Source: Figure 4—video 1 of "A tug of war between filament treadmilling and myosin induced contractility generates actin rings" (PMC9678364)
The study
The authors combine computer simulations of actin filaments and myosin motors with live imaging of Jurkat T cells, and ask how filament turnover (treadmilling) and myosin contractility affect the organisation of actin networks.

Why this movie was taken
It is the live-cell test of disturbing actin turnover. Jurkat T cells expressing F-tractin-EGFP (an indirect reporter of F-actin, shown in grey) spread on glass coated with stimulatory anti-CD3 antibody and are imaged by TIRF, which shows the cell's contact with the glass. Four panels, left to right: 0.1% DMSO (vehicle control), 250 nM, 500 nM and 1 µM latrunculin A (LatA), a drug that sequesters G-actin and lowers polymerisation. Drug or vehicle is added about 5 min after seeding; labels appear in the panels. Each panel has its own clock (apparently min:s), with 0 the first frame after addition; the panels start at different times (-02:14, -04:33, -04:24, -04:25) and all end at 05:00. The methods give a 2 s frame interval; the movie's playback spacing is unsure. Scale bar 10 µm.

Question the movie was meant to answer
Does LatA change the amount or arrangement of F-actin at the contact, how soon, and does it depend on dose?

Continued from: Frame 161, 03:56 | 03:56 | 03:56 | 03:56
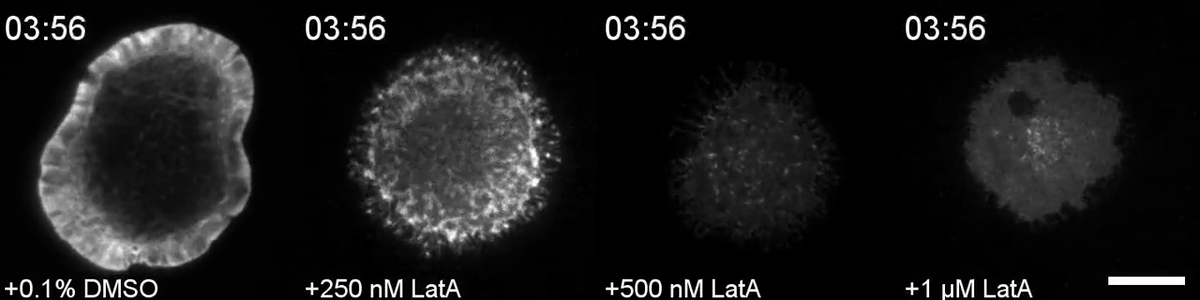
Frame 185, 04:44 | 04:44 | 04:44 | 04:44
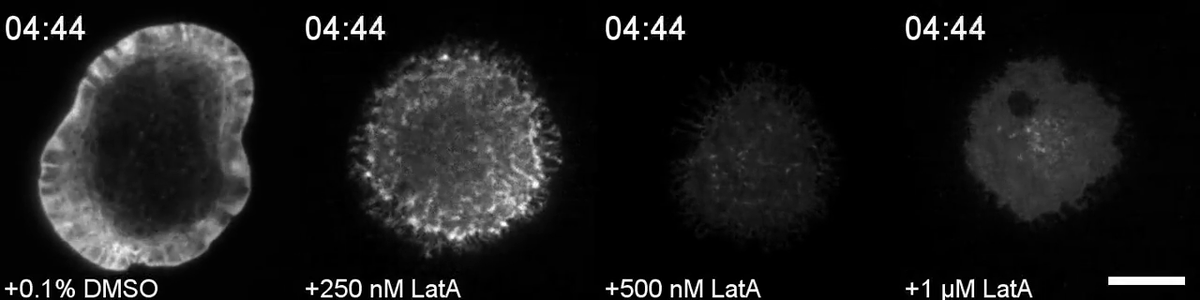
At 250 nM latrunculin, the actin ring has nearly stopped losing F-actin and holds together as a broken band. Over 48 s its total signal falls by only about 3%, with the outer border unchanged, so disassembly is now probably close to balanced by what assembly the remaining free G-actin allows. The band still reorganises: its upper and left parts blur into the mottled interior, the remaining cable stretch along the right border dims, and short, often radial strands stand out along the right and lower-right margin. These may be bundles exposed as finer mesh disassembles, or limited regrowth; F-actin signal alone cannot decide.

At 1 µM the central cluster fades by about a third more and breaks into smaller puncta without spreading out, so its filaments are probably being lost rather than dispersed. At 500 nM only dim fragments and edge strands remain. Both cells stay spread for minutes without a visible actin ring.

The vehicle cell keeps its ring while remodelling locally: an F-actin-rich patch forms at its indented waist around 04:20 and persists, and filaments or bundles line the nearby inner border, consistent with continuing turnover.

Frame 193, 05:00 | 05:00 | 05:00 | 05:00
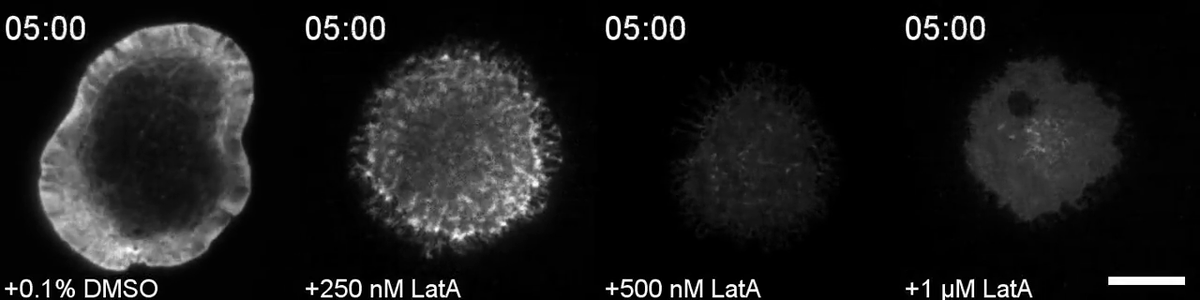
The vehicle cell keeps remodelling its actin ring in place, while the latrunculin cells settle into their depleted states. Over 16 s the control's outline holds, the F-actin-rich patch at its waist fades, dark radial slots in its left margin partly fill, and fine curved filaments or bundles show along the adjoining inner border, most clearly around 04:52-04:54. Edge assembly is probably balancing inward flow and disassembly, though flow cannot be tracked here.

At 250 nM the clumpy band and its marginal strands persist almost unchanged, with no sign that they are growing. At 500 nM and 1 µM little changes: dim fragments and a small central cluster remain in spread contacts, with no sign of ring recovery.

By five minutes, F-actin loss and reorganisation follow dose: the ring narrowed and broke up within about 36 s at 1 µM; contracted and brightened, then opened from about 45 s and was nearly gone by 90 s at 500 nM; and contracted until about 02:20, then partly fragmented, at 250 nM. That fits rings needing continued polymerisation, with contraction visible while the network stays connected, but one cell per dose and unequal starting stages limit the comparison.

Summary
T cell receptor engagement by anti-CD3 drives actin assembly at the contact edge. Inward flow, myosin contraction and disassembly probably then shape a ring around an actin-poor centre. Before addition, the three latrunculin cells spread and built rings to different degrees; by -02:48 to -02:39, two had clear rings while the 500 nM cell still had an open bay. The vehicle cell kept its ring throughout, remodelling it locally, while its actin-poor centre enlarged until about 01:30. LatA sequesters G-actin, so filaments lost were not fully replaced. At each dose the ring first drew in, then came apart, faster at higher dose. At 1 µM its outer diameter fell from about 20.5 to 16 µm by 00:24, leaving cables that broke by 00:36 and a central cluster by 02:20. At 500 nM the annulus brightened and contracted from about 20 to 17.5 µm by 00:46, then thinned largely in place and was gone by 02:20. At 250 nM it contracted from roughly 27 to 22 µm between 00:36 and 02:20, partly fragmented, and slackened to under 24 µm; its F-actin loss had nearly stopped by 04:00.

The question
LatA changes both the amount and the arrangement of F-actin. Changes are visible by 00:00 at 500 nM and 1 µM, with rings opening by about 00:16-00:30 at 1 µM and 00:45 at 500 nM, and clear contraction after about 00:36 at 250 nM; exact onset is hidden by the roughly one-minute gap around addition. Loss is not immediate: at 500 nM the signal rises by about a fifth across the gap and peaks at about 00:20 before falling. From 00:00 to 05:00 total signal drops by about 40% at 250 nM, 85% at 500 nM and 70% at 1 µM, where most of what remains is diffuse, against nearly 20% in vehicle, so bleaching explains little of it. Display saturation makes these figures approximate. The movie clearly shows the effect and partly shows dose dependence, because there is one cell per dose at unequal starting stages. Frames 00:16, 00:36, 02:20 and 05:00 show it best. Myosin is not labelled, so its role is inferred; in the paper's companion movies, myosin light chain lies mostly on the inner side of the actin-rich edge, hyperactivating myosin with calyculin A draws actin inward, and Y-27632 disperses the ring while the cell stays spread.

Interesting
1. The 500 nM and 1 µM cells stay spread without a visible ring (02:20-05:00); the 1 µM contact narrows by only about 1.5 µm from 01:00 on. Adhesion to anti-CD3 may hold the membrane once spread. A dark pocket in the 1 µM contact, beside the ring's first gap, persists to the end; it could be membrane lifted off the glass or an organelle. I am confident of the persistence, less of the causes. Test: image a membrane dye, and lower the anti-CD3 density.

2. Inward contraction precedes disassembly at all three doses but lasts longer at lower dose: about 25 s visible at 1 µM, 45 s at 500 nM and 100 s at 250 nM. Contraction may need a network weakened at its edge but still connected, and end when too few filaments link the ring. Confidence is moderate for the order and low for the cause with single cells. Test: image myosin with actin at finer doses, with and without myosin inhibition, in many cells matched for spreading.

3. An F-actin cluster at 1 µM outlasts the ring. Radial central filaments gather into it by 02:20, and it then fades by about two-thirds by 05:00 without spreading out. It could be myosin-gathered, aster-like actin or slowly depolymerising filaments at receptor sites. Persistence is clear; identity is a guess. Test: label myosin II, formins and receptor clusters, and photobleach the F-actin to measure turnover.

